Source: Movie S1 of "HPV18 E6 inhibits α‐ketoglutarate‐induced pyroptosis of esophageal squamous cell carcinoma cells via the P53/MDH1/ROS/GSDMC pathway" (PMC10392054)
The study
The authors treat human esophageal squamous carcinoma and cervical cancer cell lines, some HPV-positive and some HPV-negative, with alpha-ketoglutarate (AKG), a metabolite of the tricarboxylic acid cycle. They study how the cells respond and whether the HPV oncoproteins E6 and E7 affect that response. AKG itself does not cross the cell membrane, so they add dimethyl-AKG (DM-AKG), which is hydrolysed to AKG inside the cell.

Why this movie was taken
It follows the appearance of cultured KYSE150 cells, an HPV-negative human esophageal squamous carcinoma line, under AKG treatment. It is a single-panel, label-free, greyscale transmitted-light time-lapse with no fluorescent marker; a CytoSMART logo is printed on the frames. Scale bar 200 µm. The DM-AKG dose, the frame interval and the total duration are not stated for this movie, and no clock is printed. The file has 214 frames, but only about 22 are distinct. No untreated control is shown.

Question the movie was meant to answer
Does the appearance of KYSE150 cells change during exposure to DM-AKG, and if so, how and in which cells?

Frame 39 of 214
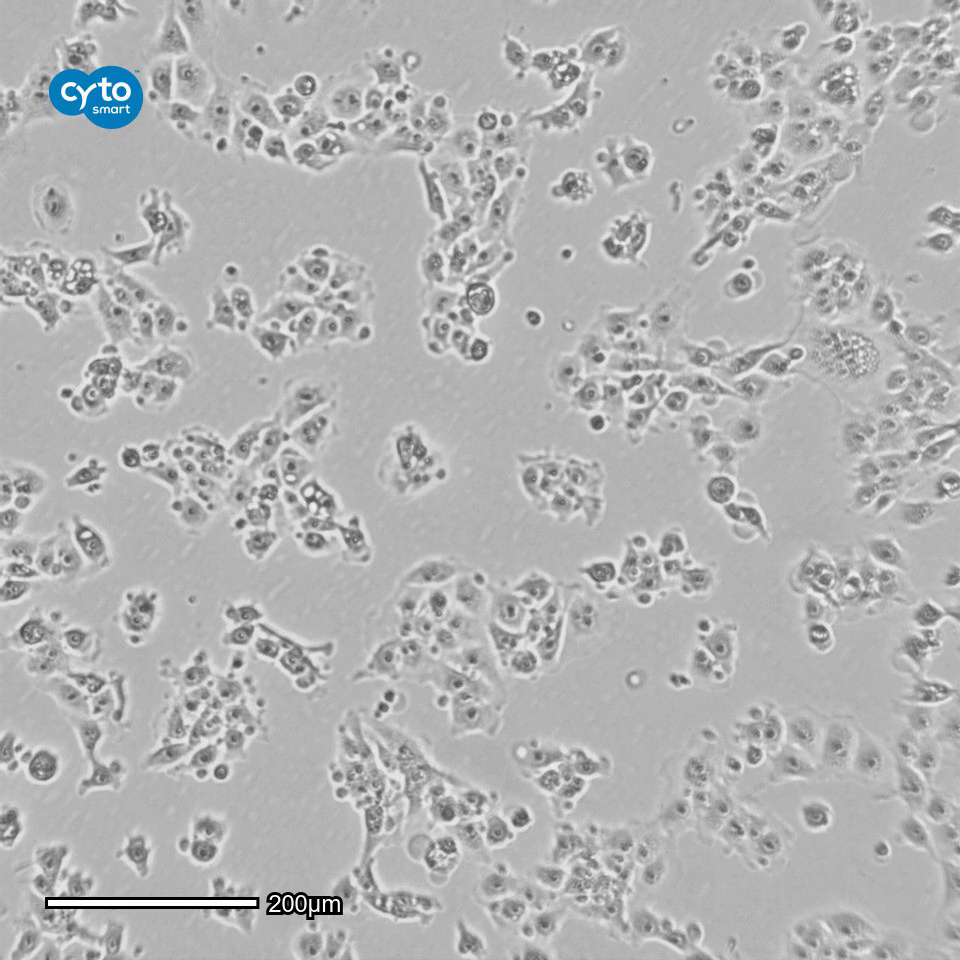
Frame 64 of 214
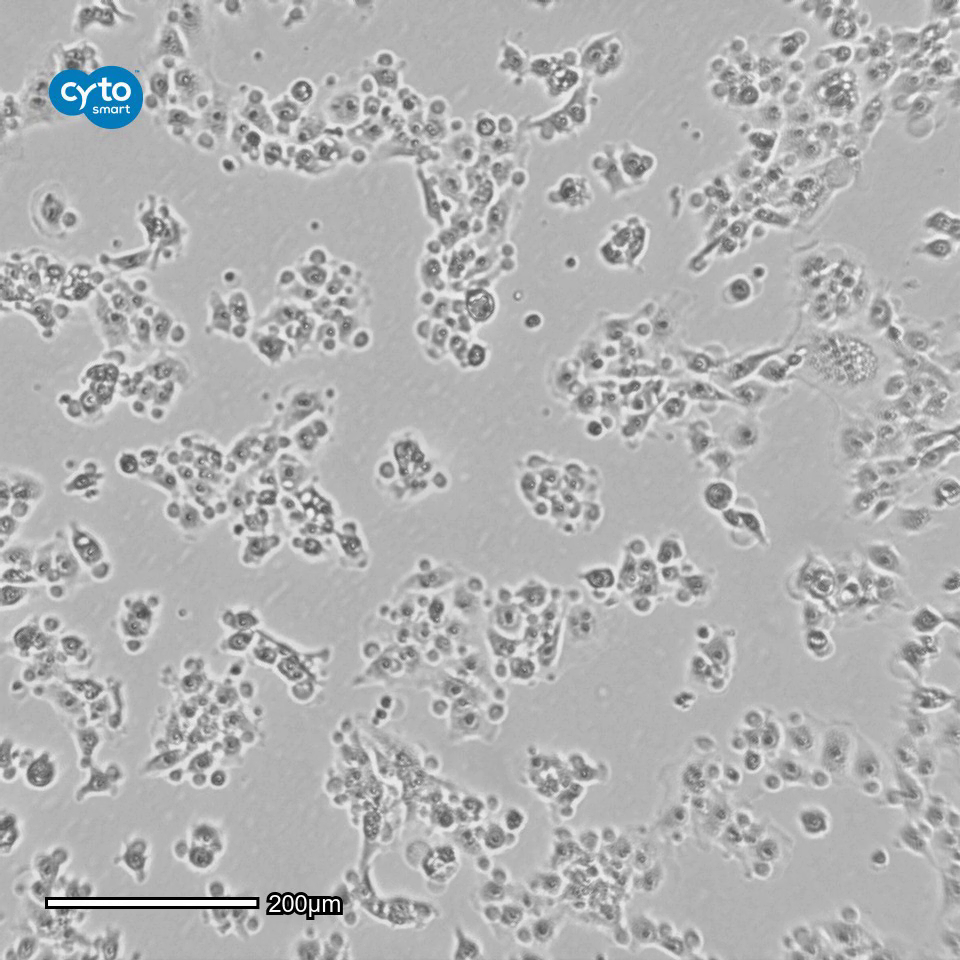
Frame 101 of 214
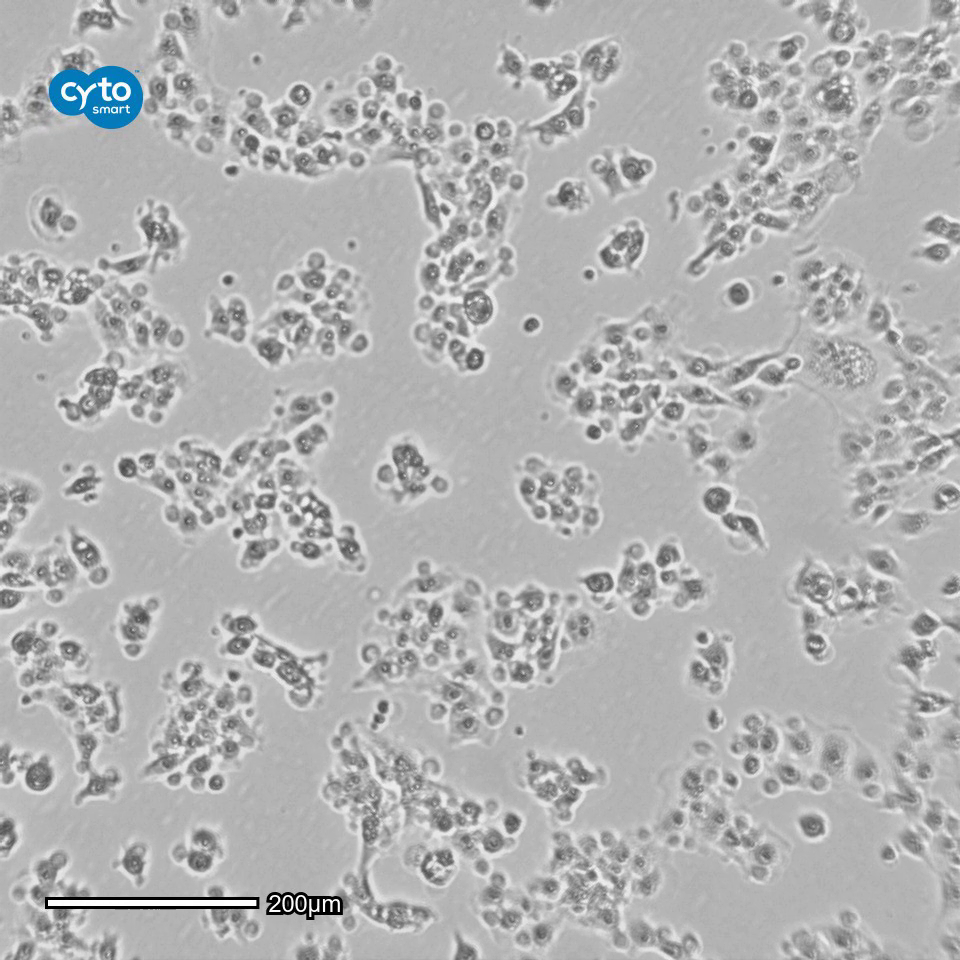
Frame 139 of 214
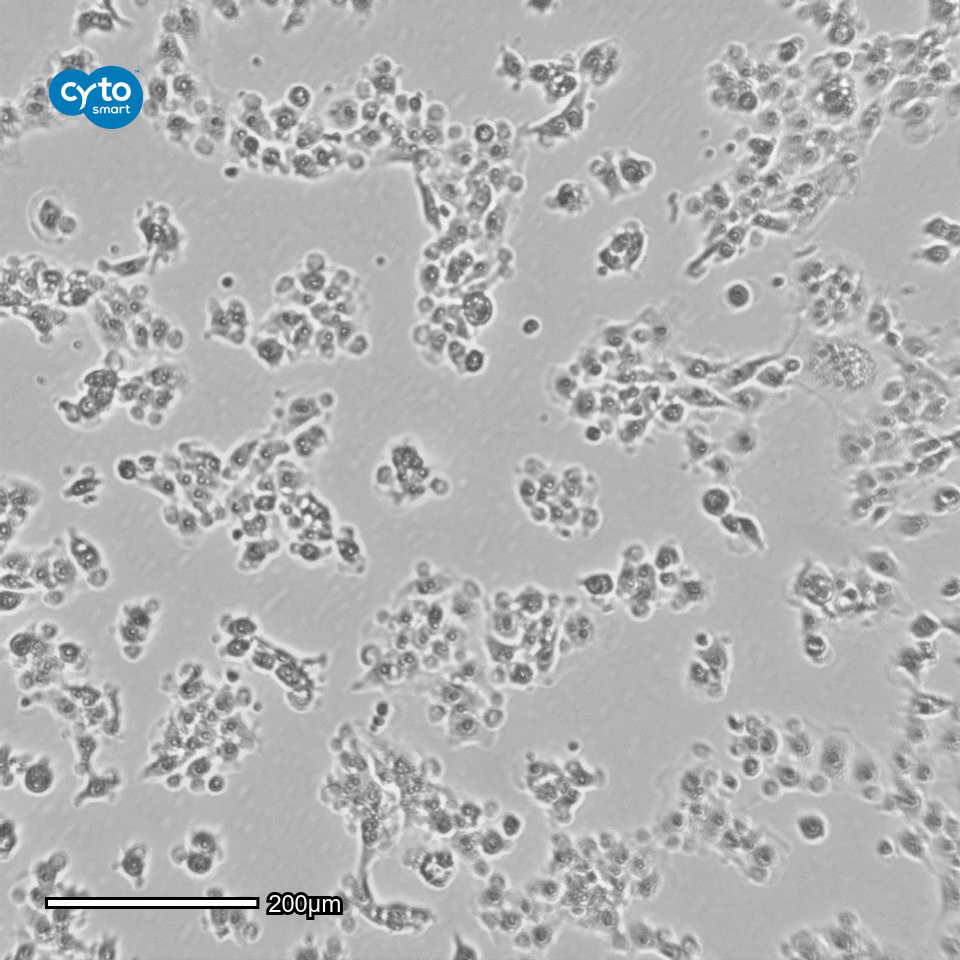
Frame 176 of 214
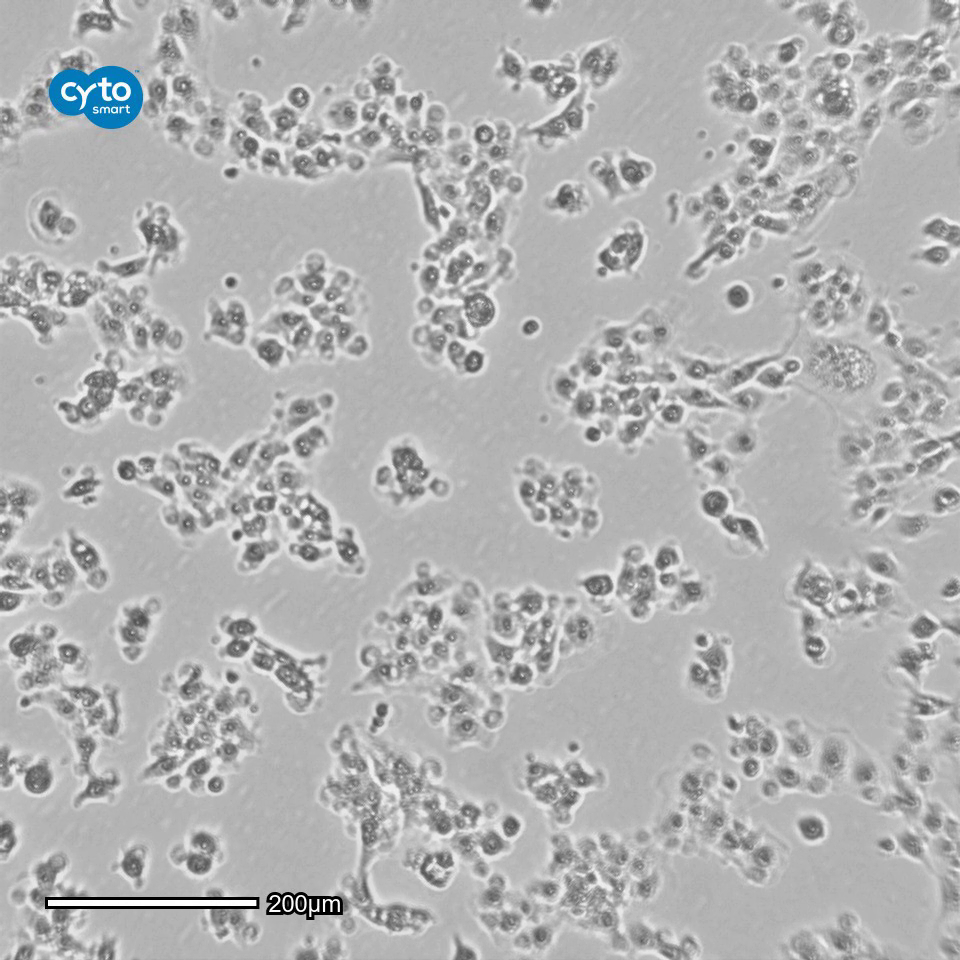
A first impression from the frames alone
Blebs form dense, stop growing, then slowly pale in place: two separable phases. Seen: many small, dense blebs appear mainly between frames 31 and 64, enlarge until about frame 101, then lose contrast while size and position barely change. Known: pyroptotic balloons are typically large and pale once they swell, and apoptotic blebs usually cycle and fragment. Inference: the cortex may fail first, with cytosol still retained, and the membrane may become permeable only later and gradually. Fixed bleb size would fit scaffolded or cross-linked membranes, or osmotic equilibrium after pores open. If so, shape change and lysis are distinct steps, and scoring blebs as death would date death too early. Long sampling intervals could hide bleb cycling.

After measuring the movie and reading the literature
Cell blisters fade during swelling and after it
Cancer cells given a cell-permeable form of alpha-ketoglutarate put out dense blisters that begin to fade while still swelling and go on fading slowly at nearly constant size, so the two changes overlap, and the movie cannot show when the membrane starts to leak.

The movie has no dye, no control and no clock, so it cannot show when the membrane leaks, whether the cortex fails, or whether the bleb membrane is scaffolded. It can show how bleb size and optical density change relative to each other.

KYSE150 cells under DM-AKG put out dense spherical blebs, mainly at frames 39-63. The first reader saw this correctly, and the paling is real: in 29 clean blebs contrast fell to 47% of peak. Compact dark bodies and plate scratches stayed equally dark or sharp, so brightness and focus are unlikely to explain it. None of the 29 shrank markedly; 11 of 84 automatic tracks did, and the cause of those is unchecked.

The two phases overlap. Paling began before a bleb reached 90% of its final radius in 23 of 29, but in only 49 of 83 of the automatic set. With an 80% criterion the automatic set reverses: 27 before, 17 same, 39 after. Between 37 and 62% of the loss was complete at 80-90% radius in the hand-picked set (31-51% automatic). Measured by matched half-times, paling lags growth slightly, in 18 of 27 and 42 of 65 blebs. And 14 of 24 blebs whose radius was stable still lost more than a tenth of their contrast. So the reader's late paling in place exists, but as the tail of a process that starts during growth.

Swelling by water entry would dilute the contents: fixed solids predict 0.40 of peak contrast and 0.47 was seen. Yet dilution cannot explain paling at constant radius, and growth predicts paling only weakly from bleb to bleb. My inference is dilution first, with slow loss or rearrangement of contents joining later. Pores open from the start would fit as well as pores that open late.

The source paper says cells "swelled, rounded and blistered", with blisters in Fig. 1A against a clean control, and plots no bleb kinetics in any figure opened. DM-αKG blebbing with LDH release and PI entry was described in other lines (PMC8410789). In macrophages, dyes showed death and permeability to be separable from lysis, with swelling after dye entry (PMC5682879). What remains new is a small timing measurement in one field.

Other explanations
1. Separate, later permeabilisation as the main cause of paling (first reader), about 20%. For: paling lags growth (18 of 27; 42 of 65) and continues at constant radius (14 of 24). Against: 23 of 29 start paling before 90% of final radius, and 37-62% of the loss is complete by 80-90% radius. No dye, so pores could be open from the first swelling.

2. Dilution by swelling alone, about 10%. For: r^-2 gives nearly the right total. Against: constant-radius paling. Radius is seen only in projection, so growth in height could hide.

3. Focus drift, about 5%. For: stage drift has a similar time constant (3.5 intervals), whole-image sharpness falls 10%. Against: scratches and dark bodies stay sharp, though they may lie lower than the blebs.

4. Phase-contrast shade-off in larger objects, about 10%. For: centre lightens a little more than rim (-17 against -22). Against: constant-radius paling; a dark round cell stays dark.

5. Scaffolded or cross-linked membrane: untested; a size plateau needs only osmotic or mechanical balance.

6. Apoptotic cycling: none seen in the tiled tracks, but 11 of 84 automatic tracks shrank, and unknown intervals could hide fast cycles.

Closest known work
Nearest by experiment: PMC8410789 (passages opened): same compound in HeLa and other lines; swelling, large blebs, LDH release, annexin/PI double positivity, GSDMC. No bleb kinetics in the passages read.

Nearest by idea: PMC5682879 (passages opened): macrophages; death and permeability are separable from lysis; swelling follows dye entry; small proteins leave before LDH. Same two-step idea, with the dye this movie lacks, and with permeability before swelling, the opposite of the reader's order.

PMC6294780 (passages opened): swelling before Sytox entry and rupture; balloon-like blebs at loss of integrity, not blocked by myosin inhibitors. GSDMD macrophages.

PMC6733836 (passages opened): silver ions give irreversible growing blebs that need Na+ entry and are reduced by hypertonic medium. Contrast not measured in passages read.

PMC8293990 (passages opened): osmotic pressure and pyroptotic blebbing; cytoskeleton stabilisers reduce blebbing, not permeabilisation.

PMC10611922, PMC9754625: abstracts only.

Left as new: only the relative timing of bleb size and contrast in 29 (84) blebs of one DM-AKG-treated KYSE150 field.

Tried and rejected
- My first reading, "most paling happens during swelling, as dilution predicts", was narrowed: the share depends on threshold (31-76%), and matched half-times show paling lagging.
- 246 automatic spots included debris and merged shapes; filtered to 92, 84, then 29 hand-picked, not blinded.
- Background brightness drift: rejected. Radius bias at low contrast: rejected by simulation. Focus drift as main cause: not supported by scratches or dark bodies.
- One sudden synchronous lysis step: not seen.
- Exact r^-2 law per bleb: not established.
- Two of four "round cell" boxes missed a clear dark cell and were not used.

